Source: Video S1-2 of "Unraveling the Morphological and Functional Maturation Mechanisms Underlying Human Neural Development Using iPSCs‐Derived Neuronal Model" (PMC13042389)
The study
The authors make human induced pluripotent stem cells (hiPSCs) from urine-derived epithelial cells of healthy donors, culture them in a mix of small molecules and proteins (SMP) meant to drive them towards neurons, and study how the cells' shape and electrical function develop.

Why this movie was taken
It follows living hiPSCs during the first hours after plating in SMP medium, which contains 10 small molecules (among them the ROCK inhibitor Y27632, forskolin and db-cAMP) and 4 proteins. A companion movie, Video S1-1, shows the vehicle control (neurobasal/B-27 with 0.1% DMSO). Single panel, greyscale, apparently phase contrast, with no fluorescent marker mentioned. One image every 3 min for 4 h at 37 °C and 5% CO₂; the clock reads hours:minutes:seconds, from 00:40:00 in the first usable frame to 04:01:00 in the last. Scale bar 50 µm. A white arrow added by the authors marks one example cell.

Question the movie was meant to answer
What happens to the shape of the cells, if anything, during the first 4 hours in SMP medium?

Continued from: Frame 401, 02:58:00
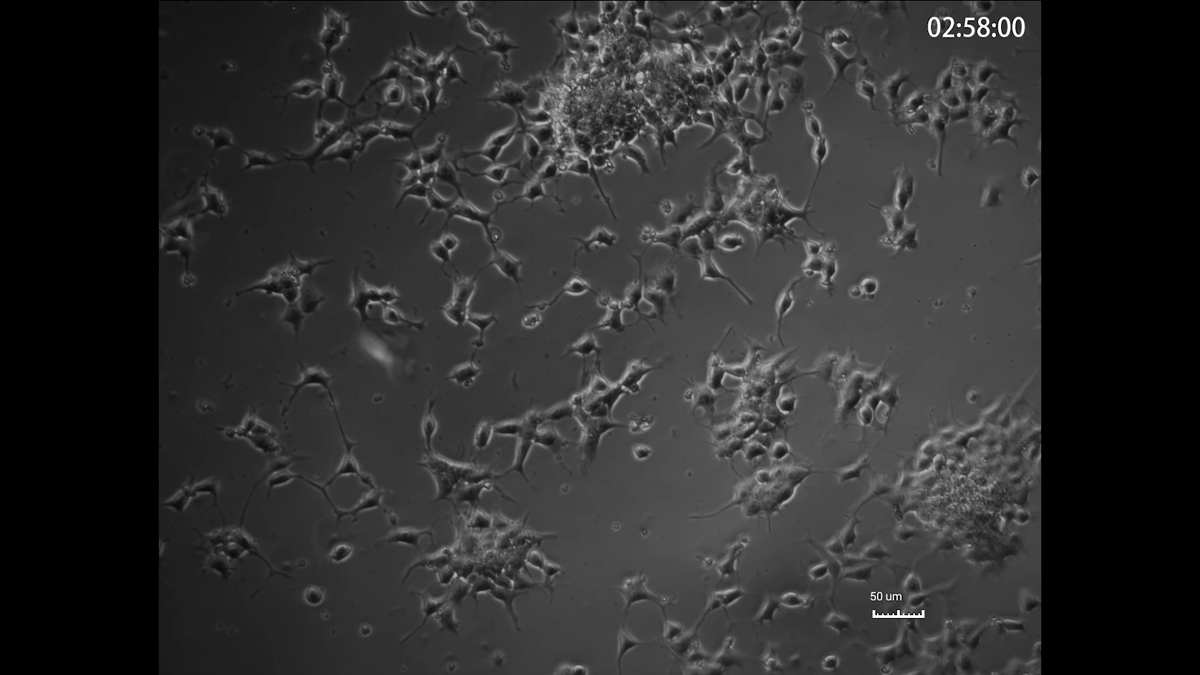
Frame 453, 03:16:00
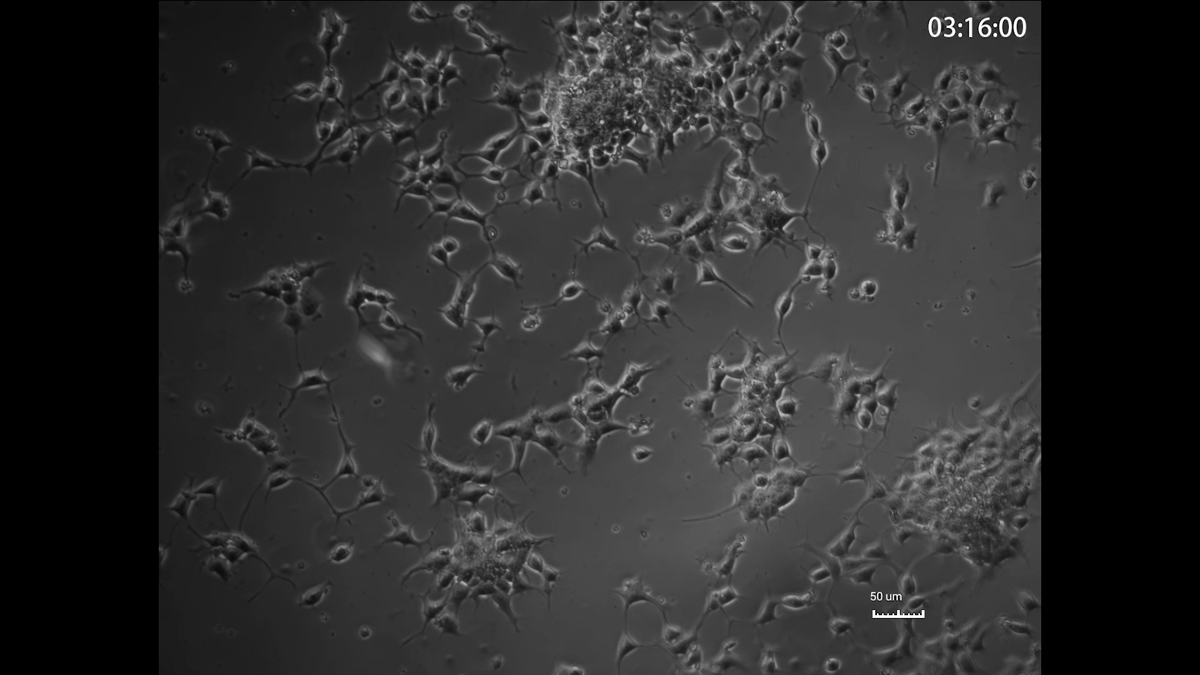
The cells leave their near-standstill, gaining several links and losing one. In the centre, a small cell below the top aggregate draws out a side arm that meets the process rising from the cluster beneath by about 03:07, and the link persists at 03:16. On the left, a cluster joins the arched cell below it by a thin thread, and at the far left a pair of cells now reaches the small mound below. Actin-driven extension with adhesive capture probably explains these links. In the lower left chain, by contrast, the granular link between the last two cells has parted by 03:04, and the lower cell, freed on that side, becomes star-shaped. Residual tension probably overcame a weak contact.

A round cell at the lower left becomes a spindle, so late spreading continues. In the central cluster, cells spread apart into pointed shapes while staying linked, suggesting they gain matrix grip without losing all cohesion.

The long process beneath the top aggregate swings sideways by roughly 10 µm and may shorten slightly, so its tip is less firmly anchored than I inferred at 02:58. Several cells remain round, and identity remains untested.

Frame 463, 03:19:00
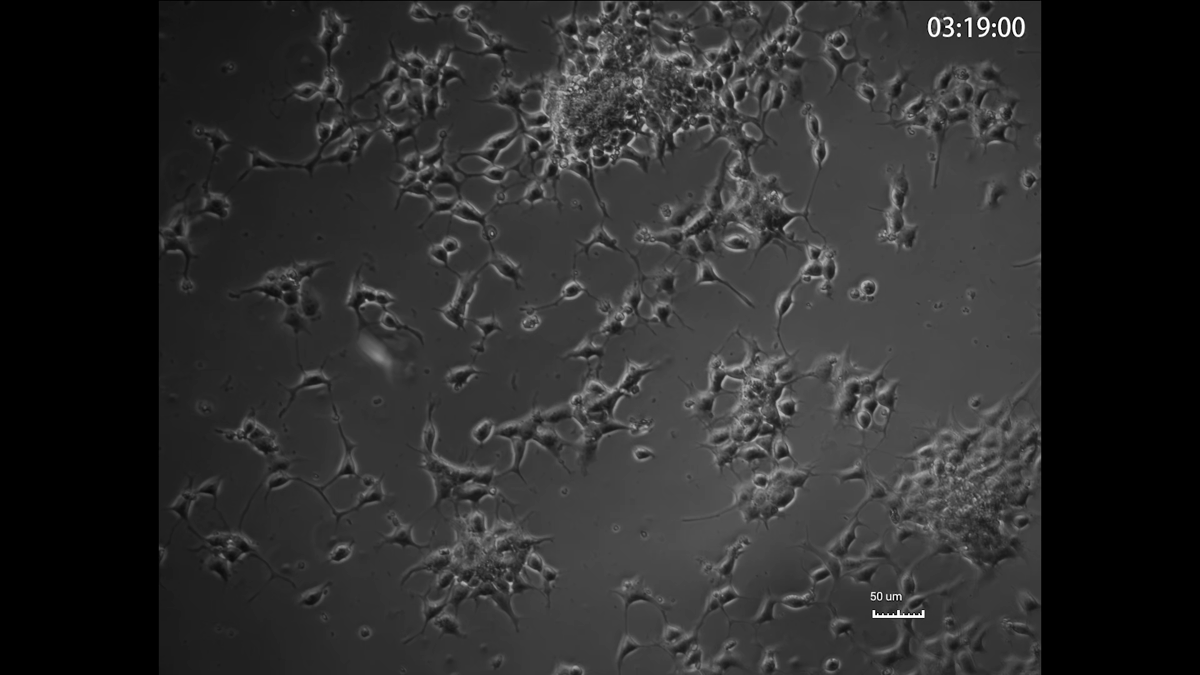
The cells largely hold the arrangement reached at 03:16, with no clear net growth, retraction or detachment in three minutes. The long free process from the lower lobe of the lower central cluster keeps its length and position. The spindle above that cluster stays anchored to it by its tail, and the star-shaped cell beside the lower right aggregate keeps its arm toward the small lobe. The recently formed central link and the threads on the left also persist, so they are not momentary touches. Adhesion is probably balancing residual tension in these processes while their tips advance little.

The long process beneath the top aggregate stays where it swung, so its sideways movement has paused. Cells in the small lobe look darker and more distinct, but a slight focus change can explain this, so I would not infer flattening. A few isolated cells remain round.

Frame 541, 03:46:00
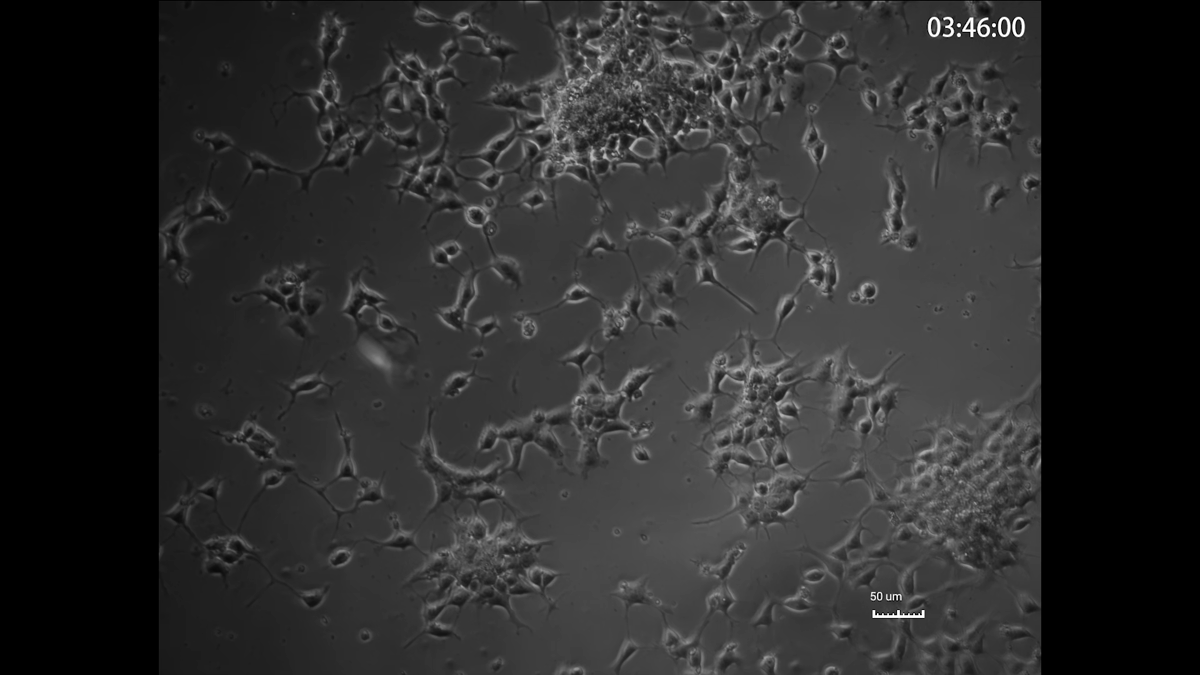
The cells continue to remodel their network, gaining some contacts while losing others. On the left, the arched cell becomes a shorter spindle and loses its link to the star-shaped cell beneath, which was intact at 03:31, while its thread to the cluster above thins but is still faintly present. Residual actomyosin tension probably overcame weak adhesion there. Nearby, a process from the small mound reaches a single spindle by 03:31.

Elsewhere, spreading goes on. Along the lower margin of the top aggregate, edge cells arch outward and enclose cell-free gaps, one about 25 µm wide by 03:31. They probably pull on the matrix while keeping hold of their neighbours. A flat cell in the centre becomes star-shaped and reaches the chain below, the small lobe beside the lower right aggregate draws longer points, and the spindle above the lower central cluster lengthens its tail slightly.

Other cells reverse course: left of centre, an elongated cell becomes round and phase-bright from about 03:28 to 03:46, and a central cell becomes compact and granular. Retraction, stress or, for the rounded cell, entry into mitosis could explain this; no division of it is visible yet. Spread shape is thus reversible, even in SMP medium.

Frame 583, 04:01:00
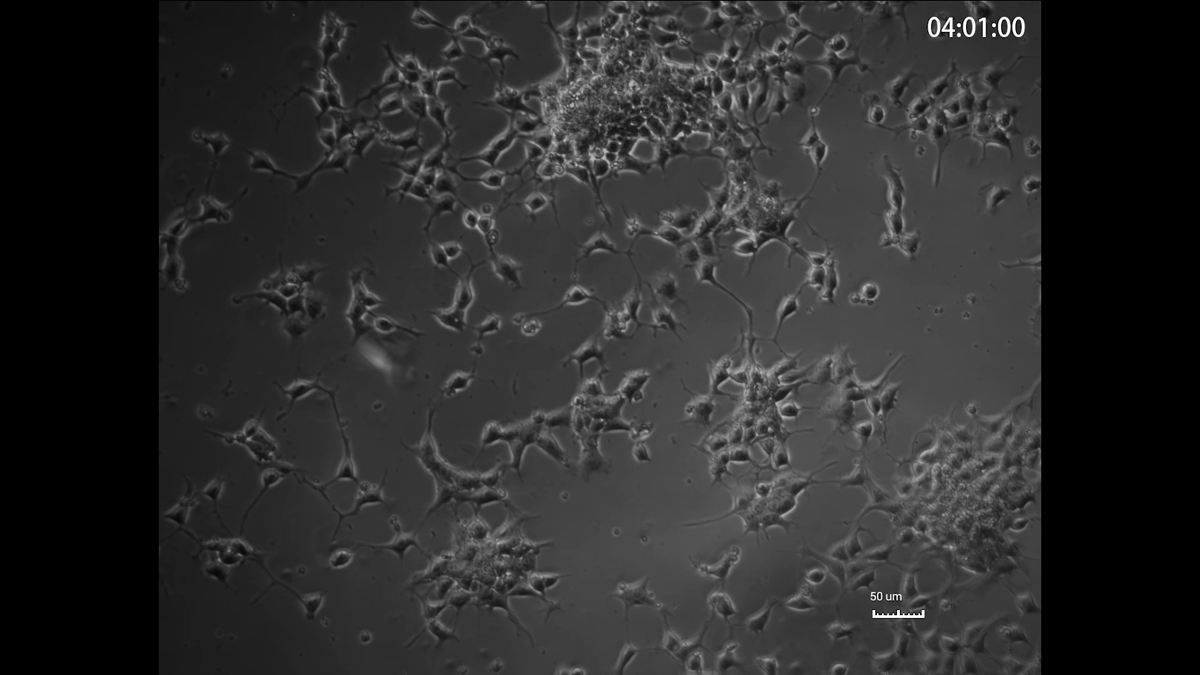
The cells add two linked partners and, left of centre, another one divides. The phase-bright cell that had rounded by 03:46 elongates at about 03:55 and is two small adjoining bodies by 03:58, still paired at 04:01, with the thread to the cell below still attached. That supports mitosis as the reason it rounded and makes retraction or stress less likely. This is the second such event in the same small group, after the one at about 02:13, so some cells are still cycling although they have already spread and linked up.

The long process from the middle cluster bends downward and meets the lower central cluster by about 03:52, after which it keeps its contact in a curved path. Its tip moves only a few micrometres before contact while a thin point rises from the target, so both sides probably close the gap by actin-driven protrusion.

On the left, the shortened spindle and the star-shaped cell beneath rejoin by about 03:52, so the break noted at 03:46 was temporary. The large aggregates stay cohesive. Over this movie the cells have become tapered and linked, but neuronal identity needs markers or electrical recordings.

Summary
Human iPSCs attach to matrix and reshape by pushing out actin-driven protrusions that adhesions hold. Y27632 should ease contractile retraction, and microtubules probably support longer processes, though none of these molecules is visible here. At 00:40 many cells were round or only angular, with short points, and the aggregates were compact. By 01:22 cells were drawing out tapered processes and reaching neighbours. From 02:01 to 02:46 processes increasingly ended in contact. Tips advanced slowly: one from the middle cluster moved about 24 µm between 01:49 and 02:58, while one below the top aggregate stayed just under 50 µm long. Links mostly held until 02:58, then new ones formed by 03:16. One link in the lower left chain parted by 03:04 and stayed apart, while another on the left broke by 03:46 and re-formed by 03:52, so adhesion and residual tension stayed in competition. Aggregates spread at their edges while keeping dense, probably multilayered cores, and the two top ones joined. Two rounded cells apparently divided, at about 02:13 and 03:58. By the end most cells formed a loosely linked network, though a few stayed round.

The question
Many cells change from round or weakly angular to spindle- or star-shaped, with tapered processes often longer than a cell body and many contacts between cells. The frames at 00:40, 01:22, 02:46 and 04:01 show the progression. The change is uneven and partly reversible. The movie answers the shape question clearly for 00:40–04:01, but only partly for the first four hours, because the first 40 minutes are missing and protrusion had already begun. About 15 minutes also seem to be missing between 01:31 and 01:34, so rates across that step should not be trusted. In the vehicle movie (S1-1), most single cells stay round to 04:01; a few spread, one small group draws out two long points, and no linked network forms. That contrast supports an effect of SMP beyond ordinary attachment, as the authors conclude. Still, the vehicle field is sparser with fewer large aggregates, its cells are rounder from the first frame, and it is one field of each. The comparison does not say which component acts. Raised cAMP can give epithelial cancer cells processes rapidly without new protein synthesis, an effect copied by inhibiting RhoA signalling [PMC3510439], so a fast shape change need not mean a new identity. Nothing here shows that the processes are neurites or the cells neurons.

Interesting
1. Two neighbouring cells left of centre rounded up and became paired bodies, one at about 02:13 and one at 03:58, each keeping a thread to a neighbour. Cells could reshape before leaving the cell cycle. I am fairly confident of both divisions, but two events give no rate. EdU labelling, phospho-histone H3 staining and lineage tracking in SMP and control would test this.

2. Aggregates spread and merge without dispersing: the two top masses, separate at 00:40, nearly touch by 01:22 and share one core by 02:46, and by 03:31 edge cells enclose cell-free gaps. In mouse ES cells, Y27632 alone for 24 hours disrupts cell–cell contacts while Oct3/4 stays on [PMC2500174], so the cohesion seen here is worth explaining; the shorter time or the other components could account for it. Cells may gain matrix grip while keeping E-cadherin junctions. The spreading and joining are clear, the mechanism uncertain. E-cadherin and paxillin imaging, with E-cadherin blocking, would test it.

3. Contacts can break and re-form, as on the left between 03:31 and 03:52, and some linked cells straighten. Residual myosin tension may prune weak links despite Y27632. The reversibility is well supported, tension only moderately. Laser-cutting links and measuring recoil, with or without blebbistatin, would test tension; Y27632 alone or omitted would show its part in the shape change.

